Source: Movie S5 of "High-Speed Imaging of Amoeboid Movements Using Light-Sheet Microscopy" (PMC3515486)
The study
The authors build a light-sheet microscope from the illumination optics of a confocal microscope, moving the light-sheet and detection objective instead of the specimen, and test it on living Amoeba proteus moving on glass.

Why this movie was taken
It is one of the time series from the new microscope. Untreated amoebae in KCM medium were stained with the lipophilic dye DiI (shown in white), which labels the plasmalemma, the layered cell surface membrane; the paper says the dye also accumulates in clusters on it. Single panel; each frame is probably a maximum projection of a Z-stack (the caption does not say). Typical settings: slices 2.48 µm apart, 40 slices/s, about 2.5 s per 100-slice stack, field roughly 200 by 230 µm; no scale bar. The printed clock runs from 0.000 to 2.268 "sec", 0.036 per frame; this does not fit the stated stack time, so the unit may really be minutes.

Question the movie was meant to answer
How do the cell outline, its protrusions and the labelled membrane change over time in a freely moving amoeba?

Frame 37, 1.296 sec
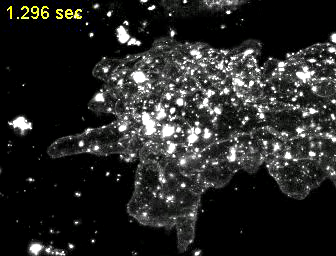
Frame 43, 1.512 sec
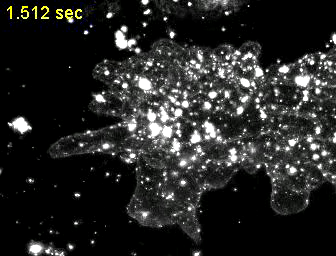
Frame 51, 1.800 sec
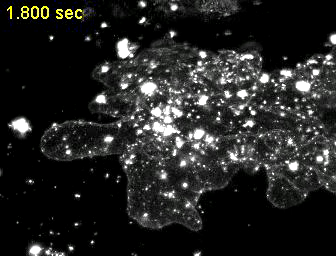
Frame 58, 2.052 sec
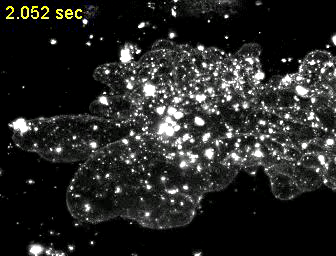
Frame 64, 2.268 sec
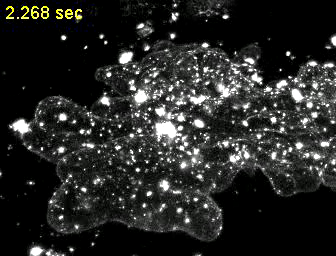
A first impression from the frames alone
The largest new lobe opens from a long-taut concave sidewall, not from an existing tip. Seen: the flank that had been drawn into a smooth concave arc bulges first, then becomes a broad lobe with a smooth rim and sparse clusters, while the old pointed process is absorbed. Inference: a wall under sustained tension was the weakest place when pressure was redirected. Its cortex may have been thinned or partly detached by stretching, or the wall may simply have lacked adhesion to the glass.

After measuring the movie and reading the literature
Amoeba's new lobe opens beside a pseudopod base
In one event in one amoeba, the biggest new lobe started on a side wall and in the corner beside an existing arm, not at an old tip; that wall had bulged outward for most of the movie, became hollow only shortly before, and showed no measurable sign of having been stretched.

First, what could not be tested: cortical actin, adhesion, depth and endoplasm flow were not imaged, and this is one event in one cell. The one general prediction that could be tested, that lobes prefer concave margins, was not borne out: 10 of 28 growth events began on concave margins, against 11-12 expected by chance.

The event itself is real. Late in this Amoeba proteus movie the largest new lobe forms on the left side of the square-ended lobe, and not at its corner or at the pointed process. The wall moves out at about frames 48-50 near the base of the left pseudopod, and the movement runs down the flank to reach the old corner at frames 55-56, at every threshold tried.

The description needs repair. The wall bulged outward for about thirty frames while retreating, and was clearly hollow only from about frames 35-40 to 47. In its favour, it then lay in the most concave quarter of the outline. But its projected length did not grow and its dye rim did not clearly dim, so nothing shows stretching. After the hollow slowly fills, the lobe proper emerges from the crotch at the pseudopod base, its rim crossing the pseudopod outline from frame 51-52. The glass is tilted to the view, so part of the lobe may come from wall above or below. The pointed process had been shrinking since about frame 29.

A plainer account fits better. The left pseudopod thickens and its clusters move toward its tip before the lobe begins; after frame 54 they stop while the lobe surges. That much is seen. That supply shifted from one to the other is inference, and clusters in the body barely moved, so no incoming stream was seen. Contact with debris at frames 53-54 may have helped, but the lobe had already started.

Evidence for the first reader's idea remains: in S4, though not S5, the most concave margins advanced more often, and the survey can miss brief concave starts. Counting this lobe as concave gives 11 of 28, still chance.

The source paper measures protrusion speeds and does not discuss where protrusions begin; all its figures were checked. Concave flanks as bleb sites, and new pseudopods taking over from the base of old ones, are published for Dictyostelium. What is left is one A. proteus example of known behaviour.

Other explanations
R1, the first reader's: tension weakened or detached the wall's cortex (about 10%). For: the wall was in the most concave quarter of the outline just before opening; in S4 the most concave fifth of margin advanced >6 px more often (10.5% v 4-6%); known for Dictyostelium blebs. Against: brief concavity, no lengthening, no clear rim dimming, events at chance, S5 margins show no such bias (6.6% v 5.6-8.7%). The decisive actin/linker imaging cannot be done.
R2, wall lacked adhesion: about 15%, untestable here.
Other or undetermined: about 15%.
Modifiers compatible with any of these: (a) much of the lobe came from body wall above or below the pseudopod (about 40%): rim overlap from frame 51-52, tilted glass (Fig 2A, Fig 3D), free protrusions in Fig S2; against, the visible flank itself moved 5 px by about frame 50; no Z-slices. (b) Contact with a fixed debris clump at frames 53-54 helped stop the pseudopod (about 30%): timing agrees; against, the lobe had already begun, the tip passes below the debris and goes on slowly to about x=11-15, and contact in depth is unknown.
Imaging artefact: <3%.

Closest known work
Nearest: PMC5532237 (passages opened): Dictyostelium blebs preferentially start in concave regions on the flanks of pseudopods, where membrane tension aids detachment; it also notes concave regions that do not bleb. Same: concave margin beside a pseudopod. Differs: small blebs under agarose, many cells; here one large A. proteus lobe and no preference over 28 events.
PMC2668753 (passages opened): Dictyostelium pseudopods form at the base of an existing one, cytoplasm flows into the new and not the old; also de novo at sides; junctions are often concave. Same geometry and takeover; different species and scale.
PMC9986612 (passages opened): A. proteus light-sheet; pressure drives cytoplasm into a weakened area, wrinkles unfold. Same organism; no concavity analysis in the passages read.
PMC9037949 (abstract only): cortex rupture in blebbing.
Left as new: only a single A. proteus example in which a crotch lobe surges as the adjacent pseudopod stops.

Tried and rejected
Stretching of the wall (arc length flat). Rim thinning (none clear). Concave preference: 10 of 28 v 11-12 by chance; curvature v later advance rho -0.08 (S5), -0.18 (S4), both in the direction of the first reader's idea but weak, with non-independent samples and possible cleft closure or overlap. The survey flags a visible tip-growth case (left pseudopod, rank 0.98) but scores this lobe's base as flat (-0.006, rank 0.34) because it picks it up at frame 52, after the hollow had partly filled; its true pre-onset curvature is -0.03, so the survey can undercount brief concave starts. Incoming flow through the body: not seen. My first pseudopod growth rates overlapped lobe and debris; replaced by separate measures. Splice, drift, threshold artefacts.

